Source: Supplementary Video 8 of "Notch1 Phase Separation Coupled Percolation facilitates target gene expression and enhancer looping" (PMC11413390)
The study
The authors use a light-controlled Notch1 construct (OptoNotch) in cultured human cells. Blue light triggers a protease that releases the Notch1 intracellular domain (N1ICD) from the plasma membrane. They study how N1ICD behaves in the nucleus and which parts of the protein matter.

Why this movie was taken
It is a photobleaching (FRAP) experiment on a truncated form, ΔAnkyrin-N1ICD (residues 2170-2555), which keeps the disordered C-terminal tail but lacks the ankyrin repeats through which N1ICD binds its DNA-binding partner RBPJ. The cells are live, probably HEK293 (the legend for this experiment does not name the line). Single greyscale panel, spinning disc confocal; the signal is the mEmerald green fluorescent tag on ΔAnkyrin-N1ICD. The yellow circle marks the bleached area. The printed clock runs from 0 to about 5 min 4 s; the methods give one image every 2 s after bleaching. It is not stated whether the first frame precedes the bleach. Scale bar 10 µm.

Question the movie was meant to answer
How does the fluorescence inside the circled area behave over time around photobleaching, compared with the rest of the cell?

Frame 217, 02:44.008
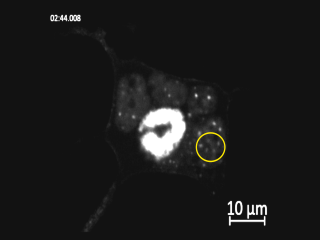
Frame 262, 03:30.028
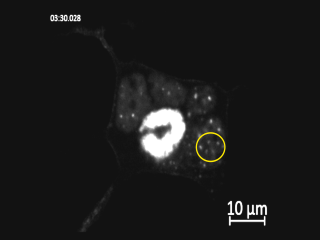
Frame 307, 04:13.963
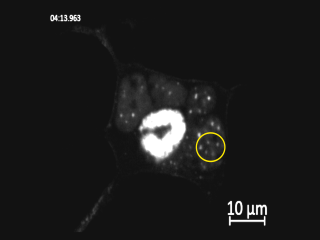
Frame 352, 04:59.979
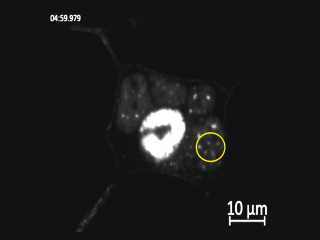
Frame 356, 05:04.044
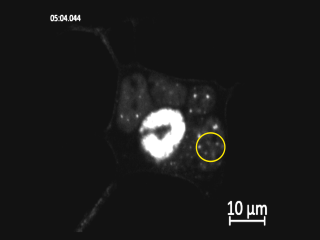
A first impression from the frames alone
Two puncta draw together, touch, and stay lobed instead of rounding. Frames: two spots about 2 µm apart near 254 s approach from about 265-270 s and touch by about 280-284 s. They look like one spot near 285 s, then show two lobes again and remain irregular at 304 s. Small low-viscosity droplets of this size would be expected to round within seconds. Inference: they may be viscous or gel-like, tethered to separate chromatin sites, fusing slowly, or overlapping in depth. Puncta in the circle keep their spacing meanwhile, so the movement may be local. The movie ends before the outcome.

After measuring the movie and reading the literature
Two Notch spots meet; fusion failure not shown
In one nucleus, one pair of bright spots of a shortened Notch protein moves together, shows two lobes for about 12 to 15 seconds and looks almost round in the last three images, so this single event does not show that the spots fail to fuse, nor that they have fused.

First, what could not be tested. Whether these two spots truly touch or fuse needs depth images, a longer recording or a mixing test, and none exists. Everything below concerns one pair in one nucleus of the only movie of this construct.

Two bright spots of ankyrin-less Notch1, outside the bleached circle, do come together. They sat 2.7±0.3 µm apart for about three minutes, closed to about 2 µm by roughly 228 s, and closed again to 0.9 µm between 274 and 282 s. Most other spot pairs kept their spacing and direction, though one was noisy, so rotation or drift of the whole nucleus is not the cause. Local deformation of that end of the nucleus is untested. The pair also brightened during the approach, so depth or focus was changing too.

The claim that the pair stays lobed to the end does not hold. It was compact at 280-284 s, lobed at 286-298 s, and compact in all three last images, with aspect ratios of 1.16, 1.26 and 1.14. Doublets assembled from real images of one of the spots would give three such values with probability 0.31 at 0.57 µm spacing and 0.002 at 0.71 µm. The in-plane spacing therefore ended at about 0.6 µm or less.

That is not proof of fusion. The final outline is still wider than one spot, the axis swung in both compact moments, and the first compact moment re-opened. Light fell 11% in the first, a drop seen in 5% of earlier windows; the 4% fall in the second is within noise. A doublet tilting in depth remains nearly as likely as a slow merger.

The surprise came from expecting rounding within seconds. In the paper's own full-length fusion movie I measured a relaxation time of about two minutes for a body about 1.8 µm across (one event), and its super-resolution panel shows a pair still oval at 10 min. Twelve to fifteen seconds of lobes in a smaller pair needs no gel or tether, assuming that time scales with size.

The paper reports fusion for full-length Notch1. It uses the ankyrin-less form for foci counts, partner content, gene expression and bleaching, and already argues that the tail controls exchange. Fusion and separation of Notch1 puncta are also published elsewhere. What is left as new is one unmentioned encounter of one ankyrin-less pair, with its outcome unseen.

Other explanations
(1) Overlap in depth, or a touching unfused doublet tumbling: about 40%. For: axis swings in both compact moments, re-opening after f334, 11% light dip at f331-334, brightness of B changing during approach. Against: the final 3.7% dip is within noise; the two stay together. Not excluded with one plane.
(2) Gel-like or chromatin-tethered pair that does not fuse: about 10%. For: separation fluctuated about a constant mean for about 190 s before approach. Against: no persistent in-plane lobes at the end; the movie stops too early to call arrest.
(3) Rigid rotation or drift of the nucleus: under 5% as the whole cause; other pairs keep distance and angle. Local deformation of the upper end is untested, as no other spot lies there.
(4) Display or duplicate-frame artefact: unlikely; distinct frames have distinct clocks, but single-frame shapes are near the resolution limit.

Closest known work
Nearest: PMC11413390 itself (opened): slow fusion of full-length N1ICD in the same system. New here: only that one ΔAnkyrin pair approaches and overlaps, which the paper does not mention.
PMC13674738 (opened by passages): N1ICD-eGFP puncta fuse and separate in live 293T cells, imaged every 5 min. Differs: N1ICD-eGFP without this ankyrin deletion, coarser timing.
PMC7946874 (opened by passages): DNA binding limits fusion of Hes.a condensates; DNA-binding mutants fuse readily. Differs: other protein, Ciona.
PMC8613291 (opened by passages): simulated chromatin network slows nucleolar coalescence.
PMC8514506 and PMC11788481: abstracts only, not opened; viscoelastic fusion and kinetic arrest.

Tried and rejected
Free-sigma two-Gaussian fits became degenerate after contact, so sigma was fixed. My first simulation used ideal round spots (AR 1.03) although tracked isolated spots read 1.24-1.55 with another fit window; I replaced it with doublets built from real spot images. My earlier reading of the final light dip as evidence for tumbling is withdrawn: it is within noise. My earlier statement that the Movie 2 pair 'rounds in under 30 s' is withdrawn: its AR goes 1.27, 1.69, 1.03-1.1, then 1.2-1.3, and its flux rise (1360 to about 1850) was not tested for focus or neighbour light. The search for pairs in Movie 2 was by eye plus closest-neighbour lists, not a full count. No second ΔAnkyrin merger was measured, and I made no systematic search of the other nuclei for one.

